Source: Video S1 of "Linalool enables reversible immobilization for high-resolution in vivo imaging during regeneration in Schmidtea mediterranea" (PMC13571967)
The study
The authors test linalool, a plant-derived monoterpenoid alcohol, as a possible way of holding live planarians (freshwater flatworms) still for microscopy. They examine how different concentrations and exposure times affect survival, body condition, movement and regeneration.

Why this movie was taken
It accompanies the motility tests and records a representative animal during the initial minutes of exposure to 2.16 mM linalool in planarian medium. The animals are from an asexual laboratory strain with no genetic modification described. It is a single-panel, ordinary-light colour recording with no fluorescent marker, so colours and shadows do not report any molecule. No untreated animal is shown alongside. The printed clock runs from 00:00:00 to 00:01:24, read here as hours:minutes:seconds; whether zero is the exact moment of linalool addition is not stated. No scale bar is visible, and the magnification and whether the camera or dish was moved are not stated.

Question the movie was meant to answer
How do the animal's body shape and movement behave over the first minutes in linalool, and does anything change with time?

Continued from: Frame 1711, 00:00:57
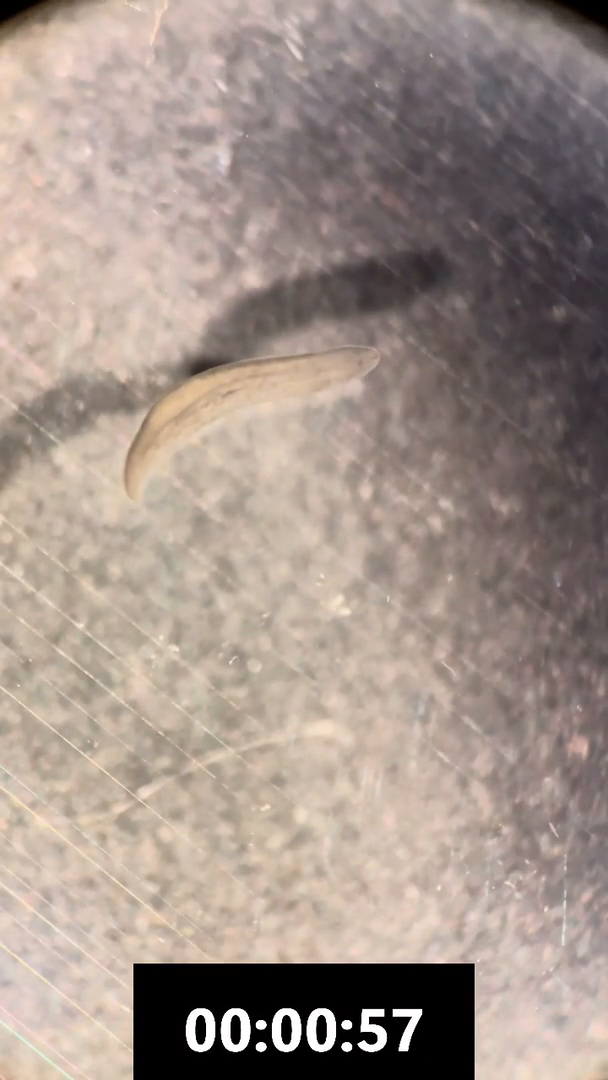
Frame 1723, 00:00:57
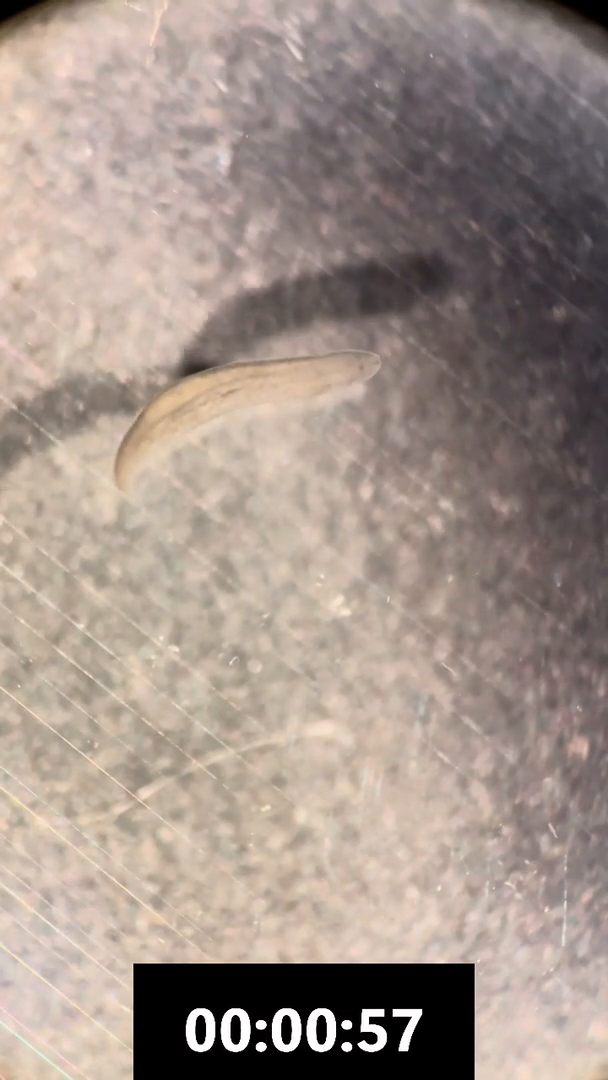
The worm pivots slightly while keeping almost the same bent shape, so this is a small adjustment between larger flexions. Against dish marks that barely move, its narrower, more strongly bent tail end swings outward, toward the convex side, while the blunt head end dips slightly the opposite way. Both shadows follow. Overall this turns the body by about five degrees, with a slight opening of the arc and no clear change in length. Slight release of longitudinal muscle on the concave side could produce the outward swing, and reaction against the medium or weak ciliary thrust could turn the rest of the body. Passive drift is also possible.

A faint dark spot near the blunt, pale-rimmed tip may be an eyespot, which agrees with that end being the head. The tip does not clearly advance along its own axis in this time. Under half a second of subdued movement cannot show linalool quieting.

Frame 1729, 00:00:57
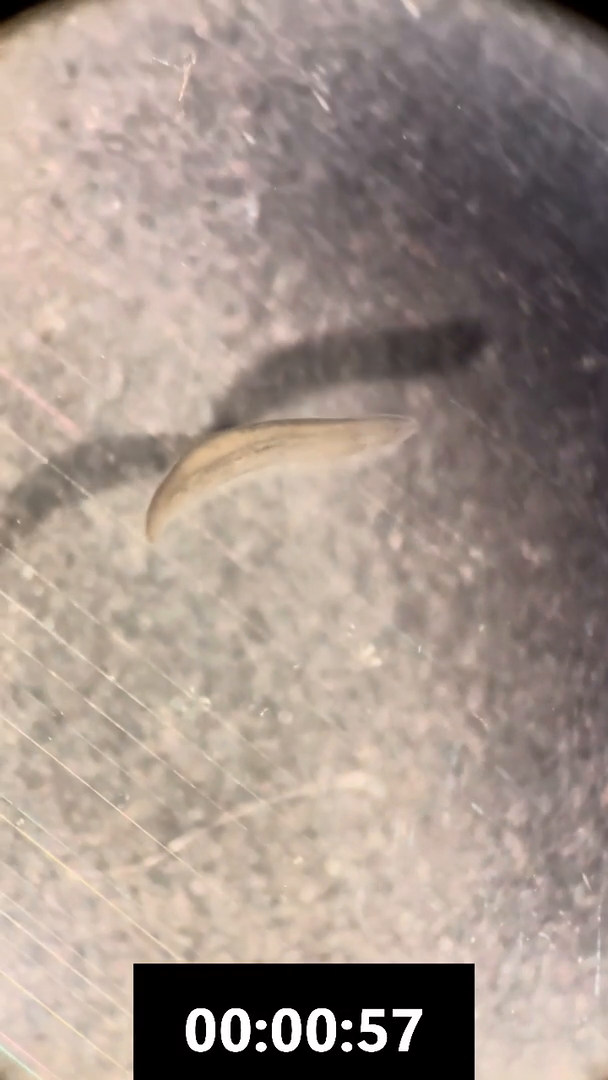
The worm is twisting its blunt head end about the long axis while the rest of the body barely changes. Within a fraction of a second that flat, pale-rimmed tip turns nearly edge-on and looks like a thin point. It also dips slightly toward the concave side relative to dish marks, while the opposite end stays in place. The nearby shadow keeps its broad, blunt end and the body span is unchanged, so a local turn fits better than narrowing or elongation. Unequal diagonal and longitudinal muscle activity is the probable cause, although passive rolling of a loosely held tip is possible.

The dark spot stays with the tip as the twist begins, then is lost from view. This fits an eyespot turned out of sight but does not prove it. The worm does not advance, and so brief a movement shows neither recovery nor quieting by linalool.

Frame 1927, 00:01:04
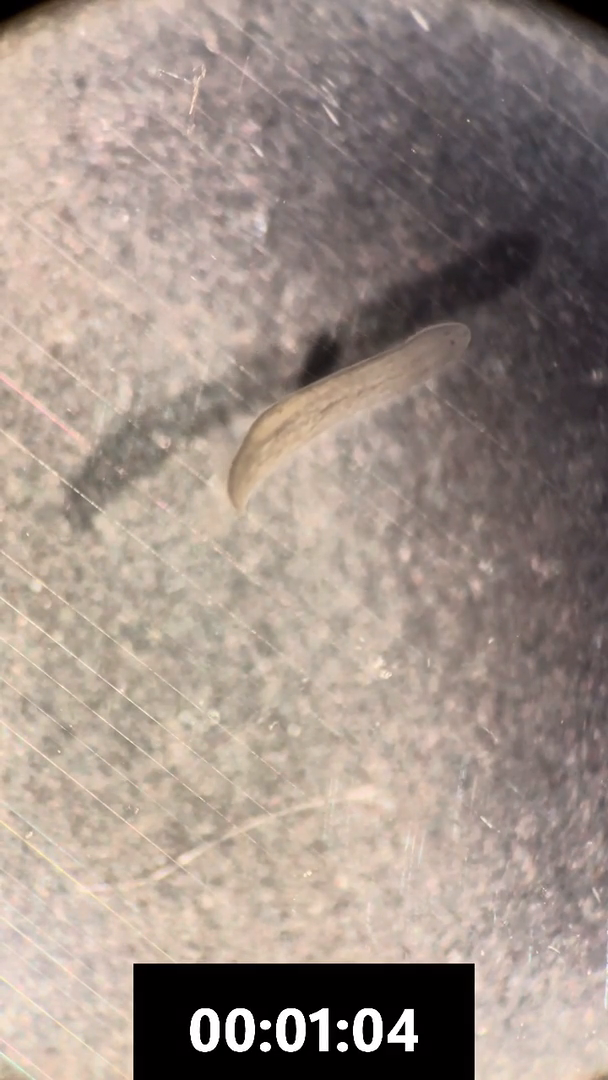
The worm keeps travelling head-first, slowly, as its body wall unbends. The blunt head end now keeps a dark spot just behind its pale rim through most of the interval, most likely an eyespot.

The tail hooks tighter at 58 s and reopens by 59-60 s, keeping to the interval of about 4 s since the last hook; no strong hook follows before 1:04. The body turns about 10° toward its convex side while advancing steadily. Measured against dish marks, it gains about a quarter of a body length in under seven seconds, mostly along its own axis, at about a third of its early pace in body lengths. Longitudinal muscle on the concave side is probably relaxing in stages. The head also looks broader, consistent with rolling partly back, which could restore ventral ciliary contact and gliding thrust, although the tail stroke may have helped.

Locomotion has therefore slowed but not failed. The gentler bending could be early linalool quieting or recovery from irritation.

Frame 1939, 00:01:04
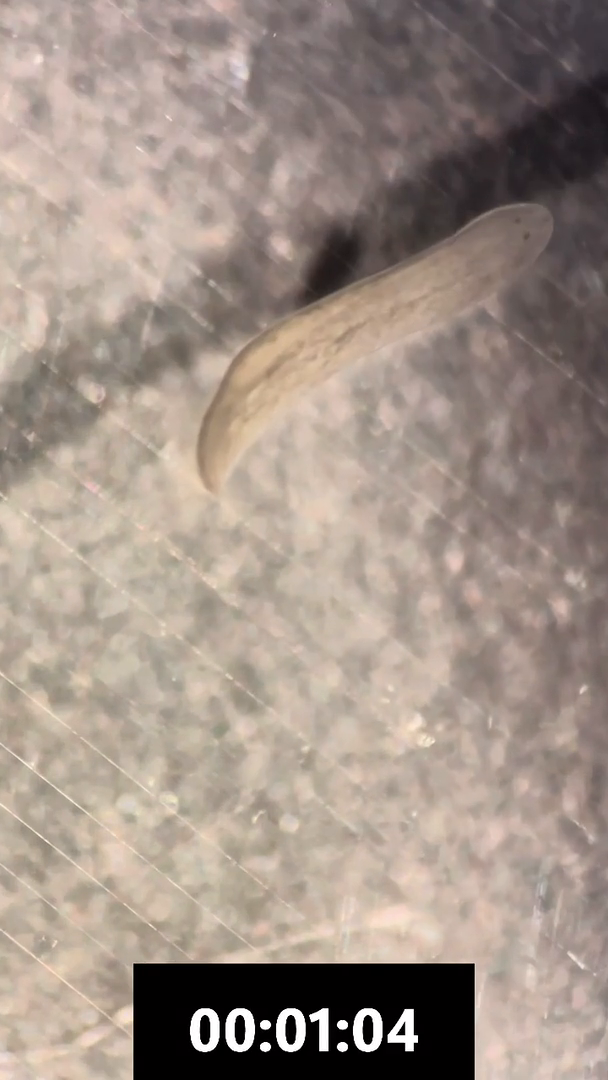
The worm holds its gently bent posture, and its head is plain. Two dark eyespots sit side by side behind the blunt, pale-rimmed tip, where one spot was clear before. This shows that the head's dorsal face is turned at least partly toward the viewer. A small head roll could have uncovered the second eyespot, but closer magnification alone could also have resolved it, so I would not call this a new movement.

The body enlarges about 1.5-fold with the dish marks, so this is zoom, not elongation. The tail keeps its bend, suggesting sustained longitudinal-muscle tone on the concave side, though a relaxed body holding its shape could look the same. No clear displacement remains after scaling, but at the recent slow pace the worm would advance only a few percent of its length in under a second. This therefore shows neither a stop nor linalool quieting.

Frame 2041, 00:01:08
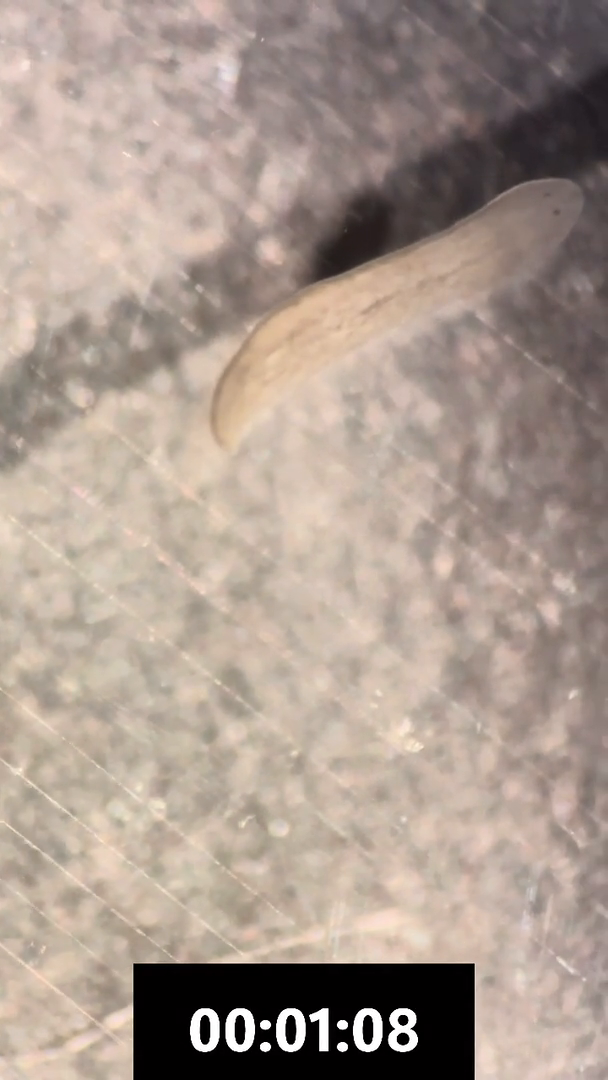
The worm is creeping head-first again, and its muscles are still working as it goes. In the first second or so the tail draws forward and its bend tightens, with a brief bulge and shallow indentation on the convex flank, while the head gains little. The end-to-end span dips by roughly 6-7%, then recovers as the body reopens and the head moves ahead. Longitudinal-muscle contraction near the tail, followed by release, is the likely cause. Because bending also shortens the span, I would not call this one shallow cycle peristalsis or scrunching.

Against dish marks, the worm gains about 10-12% of a body length in under four seconds, at or slightly below its recent pace and roughly a third of its early one. Ciliary thrust probably contributes, but the cilia are unresolved. By the end, the bent tail section is shorter and the trunk straighter. This weaker, slower movement would fit the beginning of linalool quieting, but also settling after irritation or poor ventral contact.

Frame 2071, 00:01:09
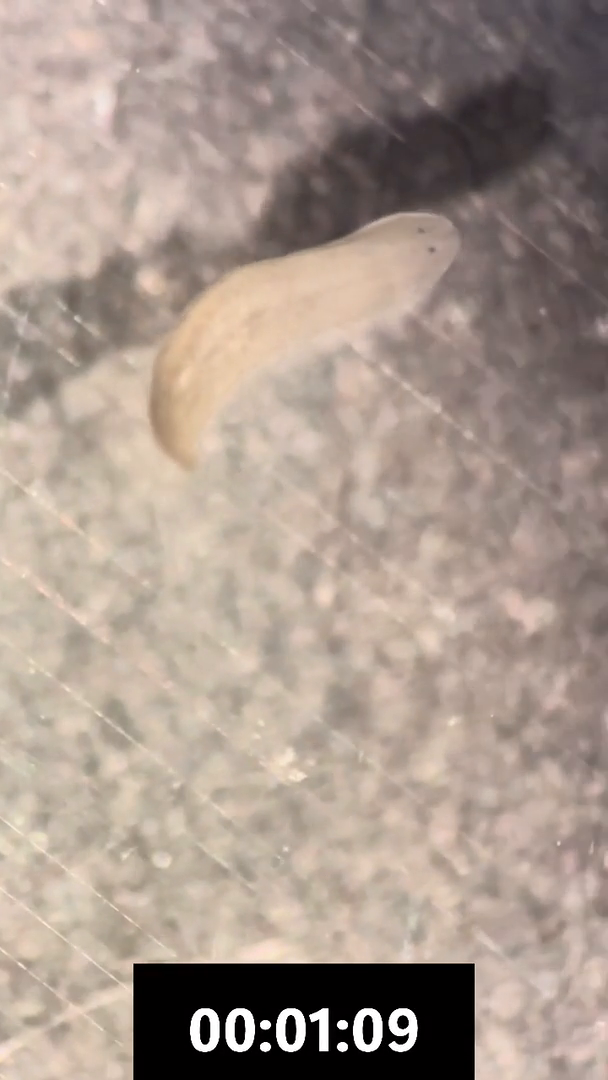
The worm's body wall contracts strongly along its length, pulling the rear up toward a stationary head. Against dish marks, with almost no zoom, the head tip stays in place while the tail moves forward. The end-to-end span falls by nearly a fifth in one second. The tail's tighter bend explains part of that, but the body also broadens, so real shortening of perhaps 10-20% is likely. The shadows separate as well, removing their dark overlap. Longitudinal-muscle contraction, strongest on the concave side toward the tail, is the likely cause; a slight roll could add to the width, since both eyespots are now plain.

The tail hooks between 21 and 58 s shortened the span mainly by bending. Here the whole trunk shortens and thickens. It is also the second tail draw in about four seconds, which strengthens the case for a muscle-driven component to the creeping. Repeated contraction-extension cycles would be needed to call it scrunching or peristalsis, and no extension has followed yet. My "weaker" description at 1:08 now looks premature: linalool has not yet quieted this muscle.

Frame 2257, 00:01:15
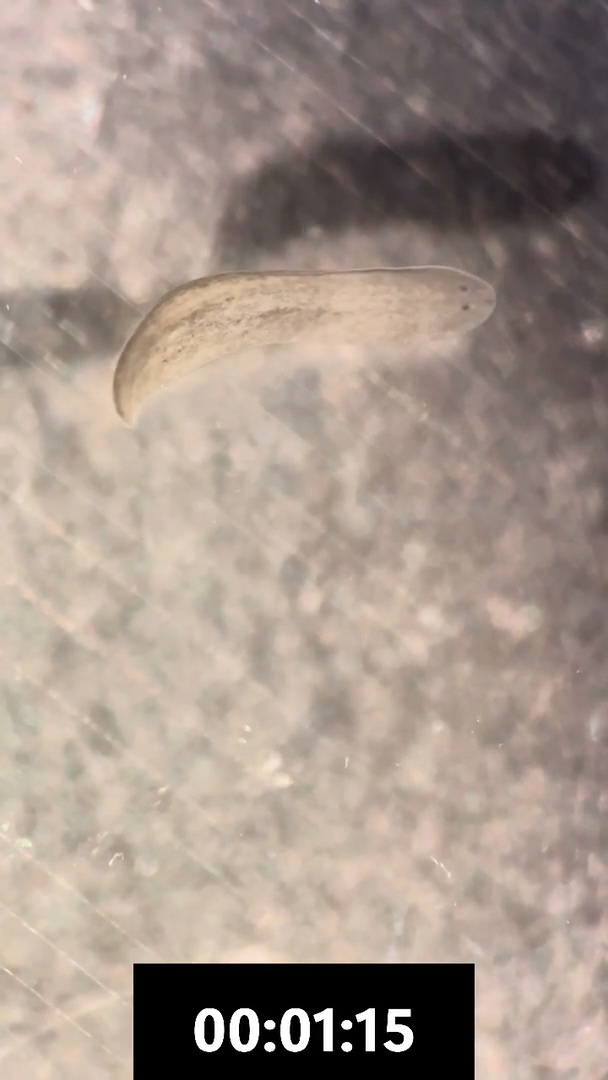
The worm completes the contraction it had begun, then partly re-extends, giving a full shortening-lengthening cycle. By 1:10 the tail has drawn in further, the trunk is short and broad, and the end-to-end span is about a sixth below its 1:09 value and a third below that at 1:08, partly through bending. The body then lengthens over about two seconds, but its span levels off some 10% short of its 1:08 value. Longitudinal muscle is probably releasing as circular muscle squeezes, although passive recoil could contribute; incomplete extension suggests that some tone remains.

Against dish marks, the head gains while the tail slips back by at least as much, so the extension goes both ways and adds little net travel. That suggests a poorly anchored tail. The front also swings roughly 20° toward the concave side, with both eyespots still visible.

From 1:12 the worm is much quieter, apart from a small tail hook near 1:14. The mottled trunk looks plainer mainly through refocusing. The missing extension noted at 1:09 has now followed, but one cycle is not established scrunching or peristalsis. Three quieter seconds could be a pause or early linalool quieting.

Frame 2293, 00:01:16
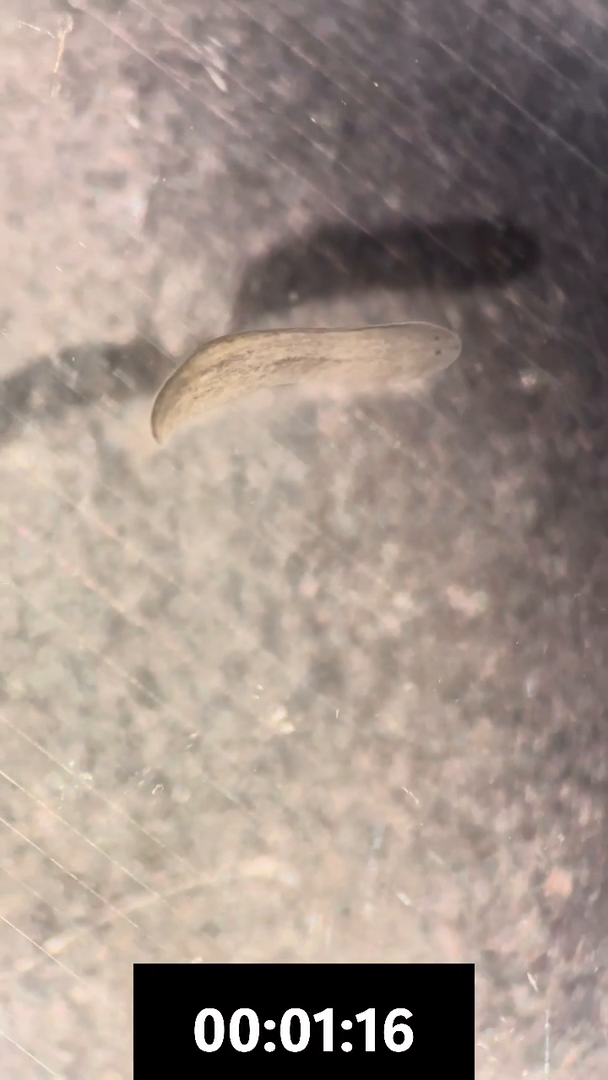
The worm is almost still, holding the gently bent, extended posture it reached after the last contraction-extension cycle. It becomes smaller, but so do the dish marks, by about a fifth, so this is zoom-out and not shortening. After scaling, the head is perhaps 2-3% of a body length farther forward and the tail's bend is very slightly more open. Both changes are near the limit of measurement, and parallax could account for them.

Both eyespots stay in view and the tail does not hook or draw forward, so there is no sign of a new roll or longitudinal-muscle contraction. Residual longitudinal-muscle tone on the concave side could keep the bend, but a relaxed body would look the same. Weak ciliary thrust could explain a real advance this small.

Apart from the small tail hook near 1:14, the quieter spell has now lasted about three seconds. That fits early linalool quieting, but earlier pauses ended in renewed bending, so only its persistence would strengthen that reading.

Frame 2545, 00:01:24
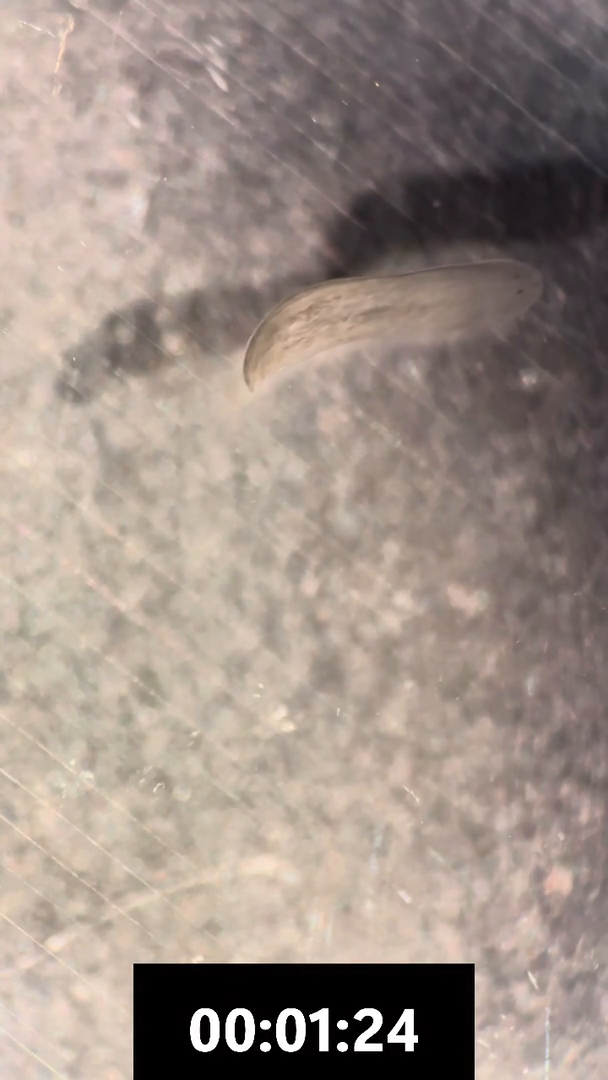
The worm is creeping head-first again, so the quiet spell at 1:13-1:16 was mostly a pause and linalool has not immobilised it. Against dish marks that stay fixed, the whole body advances about 27% of its length in eight seconds, obliquely toward its convex side, with both shadows following. That matches its pace around one minute, about a third of the early one in body lengths.

The tail draws forward at about 1:16-1:17 and again, more strongly, near 1:22. Each time the span falls by roughly 4-5%, and the first dip recovers as the head moves on. Longitudinal-muscle contraction and re-extension probably contribute, but head and tail also advance between draws, which fits ciliary thrust; unresolved cilia leave their shares open.

The tail stays bent without strong hooking, and both eyespots show, yet the worm remains roughly 30% shorter and somewhat broader than when it glided at 20 s, judged against dish marks. With the dorsal face in view and the shadow gap little changed, projection or height alone is unlikely, so longitudinal muscle has probably stayed partly contracted. By 1:24, vigorous bending has given way to gentler travel by a shortened worm: possibly lasting irritation, early quieting or poor ventral contact. Without an untreated worm, linalool's contribution remains unresolved.

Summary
A planarian glides on ventral cilia beating in mucus, while body-wall muscle, coordinated by brain and nerve cords, bends, steers and changes its length. The worm enters coiled at about 0.3 s, apparently expelled from a pipette. It uncoils and recoils at 2-6 s and opens by 7 s. It then travels head-first about one body length from 10 to 20 s, interrupted by sudden C-bends onto its side at 9 and 16.5 s, each followed by folding of the head end. A third C-bend at 21 s is not reversed: the worm stays on its side, stalls, and its tail hooks and reopens every 3-4 s, at about 25, 29, 32, 36, 39, 43, 47, 51, 54 and 58 s. Slow head-first creeping builds up from the late 30s and is clear from 46 s, at about a third of the early pace in body lengths. The dorsal face and both eyespots return by 1:04. A strong lengthwise contraction at 1:08-1:10 is followed by partial re-extension. After a quiet spell around 1:13-1:16, creeping resumes with tail draws at 1:16-1:17 and 1:22. Muscle works to the end; ciliary beating is never resolved.

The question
This movie answers the question partly. Shape and movement do change: transfer coiling gives way to extended travel (10-20 s), then a rolled, stalled arc with rhythmic tail bending (from 21 s; frame at 33 s), and finally a gently bent body creeping slowly (frames at 1:04 and 1:24). Judged against dish marks, the body also ends roughly 30% shorter than at 20 s. The frames show no paralysis by 1:24; in Hydra, 1 mM linalool needs about 7.5 minutes to act (PMC6812832), so immobility this early need not be expected. The decline is not steady, since strong contraction recurs at 1:08-1:10. Linalool's role cannot be isolated: there is one worm, no untreated animal, and transfer itself may provoke bending. Whether immobility follows later is not shown.

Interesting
First, muscle activity and progress come apart at about 21-46 s: the worm bends vigorously but barely travels. Lost ventral contact, or altered cilia or mucus, could explain this. I am fairly sure of the mismatch, unsure of the cause. Side-view imaging, high-speed imaging of cilia and vehicle-treated controls would help separate these.

Second, the tail hooks recur every 3.3-4.3 s for nearly 40 s, mostly getting shallower, then become less regular. This could be a rhythm in the nervous system or muscle released or driven by irritation. Confidence is fairly high for the rhythm, low for its source. Fixed-camera traces from treated and vehicle worms, and from head and tail fragments, would test it.

Third, the worm stays short after 21 s, even face-on, and its later creeping includes tail draws (1:05, 1:09, 1:16, 1:22). Sustained longitudinal-muscle tone with slow, irregular peristalsis supplementing weak cilia would fit. There is a precedent: anandamide stops cilia beating in this species and the worms move by peristalsis (PMC6894859). Confidence is moderate for the shortening and low for the gait. Imaging cilia in linalool would test it, and *TRPA1* RNAi could test an irritant pathway.

